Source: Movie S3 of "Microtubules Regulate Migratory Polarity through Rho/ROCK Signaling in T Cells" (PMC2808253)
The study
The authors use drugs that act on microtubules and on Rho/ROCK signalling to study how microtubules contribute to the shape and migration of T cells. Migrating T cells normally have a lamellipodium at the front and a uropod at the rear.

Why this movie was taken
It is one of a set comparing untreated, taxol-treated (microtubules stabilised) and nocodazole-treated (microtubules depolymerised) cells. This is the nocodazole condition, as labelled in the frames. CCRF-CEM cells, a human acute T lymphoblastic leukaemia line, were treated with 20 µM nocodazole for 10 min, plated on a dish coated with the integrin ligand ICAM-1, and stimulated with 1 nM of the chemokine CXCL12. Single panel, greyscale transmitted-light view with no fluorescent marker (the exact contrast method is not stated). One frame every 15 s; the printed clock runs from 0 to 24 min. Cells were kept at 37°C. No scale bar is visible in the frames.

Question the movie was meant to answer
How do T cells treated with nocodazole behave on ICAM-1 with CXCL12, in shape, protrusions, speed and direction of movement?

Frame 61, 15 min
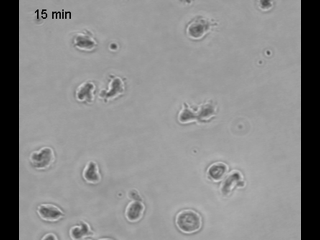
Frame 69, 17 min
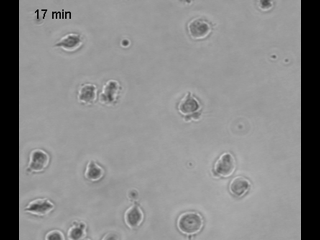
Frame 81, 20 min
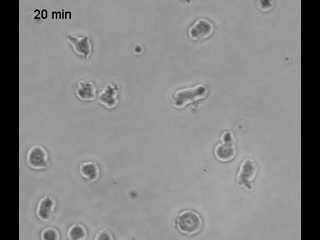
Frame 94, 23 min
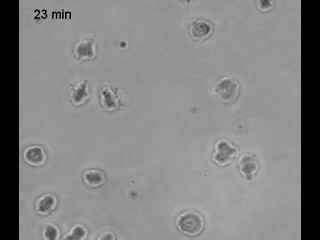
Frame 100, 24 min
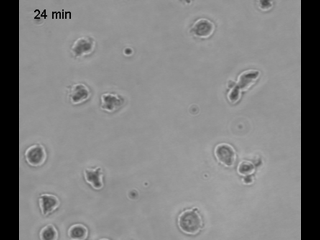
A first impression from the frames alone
The cell may pass through a waist that stays nearly fixed on the dish. Seen: the rod tightens a waist, most of its volume moves to one side and leaves a dark round knob on a neck, then the knob is drawn in and the cell has advanced by over one rounded-cell diameter. Relative to a nearby fixed spot, the waist moves much less than the cell outline. Established: leukocytes and other amoeboid cells can move through constriction rings that stay roughly fixed while cytoplasm passes forward. Inference: with microtubules gone, the waist may be a working propulsive ring braced by adhesion, rather than failed polarity. That would explain why this waist led to travel while other waists only passed volume back and forth.

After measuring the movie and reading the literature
Drugged T cell slides through a nearly still waist
For about one minute a microtubule-depleted T cell poured through a waist that hardly moved on the dish, but only 2 of 5 waists examined in the movie were this still, both had a small side process at the waist, and only 1 of those 2 was followed by clear travel.

What cannot be settled comes first. The movie is unlabelled and taken every 15 s, so neither adhesion nor contraction at the waist can be tested. The idea that a still waist is what makes a cell travel came out mixed: 3 of 5 events fit it and 2 do not.

A T cell without microtubules cannot hold one front and one back. Here one such cell becomes a two-ended rod, pinches, empties one end into the other and moves off. Over frames 81-85 (60 s) the pinch stays at x 194-196, with one mispick per method set aside, while the centroid advances 13 px and fixed spots do not drift. At frame 86 the neck jumps about 4-5 px and its remnants then trail the cell. Travel over frames 81-88 is about one rounded-cell diameter.

The zoom adds a part that the first reader left out: a short side process leaves the waist, at x 195.3-196.9 during the still minute, and is then carried along. A second cell has the stillest waist, 246.7 to about 245 over 105 s, and it too has a side process there. So both still waists carry one. Two waists without a process at the neck, A and C, were not still. One event speaks against the link: B had a process near its waist and the waist was not clearly still.

Travel does not follow from stillness. The second cell shifted only 4 px, and B travelled with a shifting waist. C swept its waist 8 px and stayed put; A fell back to its knob. In one event each from two other nocodazole movies, the waist drifted about 10 px toward the draining lobe, read by eye. That drift is what geometry alone would give, and I cannot exclude geometry.

My reading, at about 45%, is two competing ends with the neck held for a while by a side process and released with it. Seen: position, stillness and joint movement. Untested: adhesion, myosin and cause. In the main event the process shortens before the neck moves, which fits release but also fits passive dragging.

The source paper describes flow toward blebs and transient uropod-like protrusions, shows one on the side of an elongated cell, and marks no waist in Figs 1-4, 6 and 8. Dendritic cells without microtubules show competing ends and failed retraction. What remains new is small: waist positions for five events in three cells. Fast imaging with LFA-1, myosin II and actin labels would decide.

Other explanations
1. First reader: a propulsive ring braced by adhesion, fixity deciding travel. About 15%. For: main event, 13 px of centroid travel past a waist that moved about 2 px; C, not fixed and no travel. Against: D, very still, but only about 4 px of centroid shift; B, travel without a clearly still waist. A neither fixed nor travelling. So 3 of 5 events fit (main, A, C) and 2 of 5 do not (B, D). Ring activity is untested.
2. Geometry alone: a neck between a shrinking and a growing lobe looks still or drifts toward the draining lobe, with no ring or anchor. About 30%. For: drift toward the draining lobe in C, S5 and S10. Against: does not predict the stillness of main and D, nor its match with a side process. Cannot be excluded.
3. Artefact: drift, or choice of notch. About 10%. Drift is excluded. Against me: stillness depends on setting aside one point per method, and two of three tracking approaches needed that or failed. For stillness: the kymograph and the separately measured side process.
4. Touching cells or cytokinesis: very unlikely; one outline before and after, knob reabsorbed.

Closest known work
Nearest opened: PMC2808253 (source; opened). Same: cells, drug, flow toward a bleb, transient uropod-like protrusions. Left as new: waist position measured against the dish in 5 events, and a side process sharing the position of both still waists.
PMC7265309 (opened at matching passages; dendritic cells). Same: microtubule loss gives hyperactive contractility, competing protrusions, failed retraction, direction changes. Differs: no waist position in the passages read.
PMC12148041 (opened at matching passages; Drosophila fat body cells). Same: belt-like compression moving to the rear during locomotion. Differs: swimming, no microtubule drug.
Search abstract only: PMC4328143, stable-bleb migration; PMC8253594, leader blebs with cofilin at the neck.
From memory and not found by searches 28, 34, 35, 36: classic lymphocyte constriction rings fixed to the substrate, and cortical oscillations after microtubule loss. Because those may already cover this, novelty is scored low.

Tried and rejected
Whole-cell masks and watershed followed the outer halo. Narrowest-width tracking jumped between notches, 187-203 px. Notch and gap tracking agree within about 2 px in frames 81, 83, 85 and 86, and differ in 82 and 84. The comparison loop crashed on event B and was rerun. The gap track for C at frame 47 (200.7) is a failed pick, with almost no contrast on one side, and is left out. Cell D was missed until the black frame border was cropped. The side-process tracks used hand-placed windows: one per frame in main, one fixed window in D, which limits how far the D process could appear to move; the pictures in a check show it there. Presence of a process in A, B and C was judged by eye. The 5 events were chosen by eye and are too few for statistics. Movies S2, S4, S6-S9, S11 and S12 were not opened.

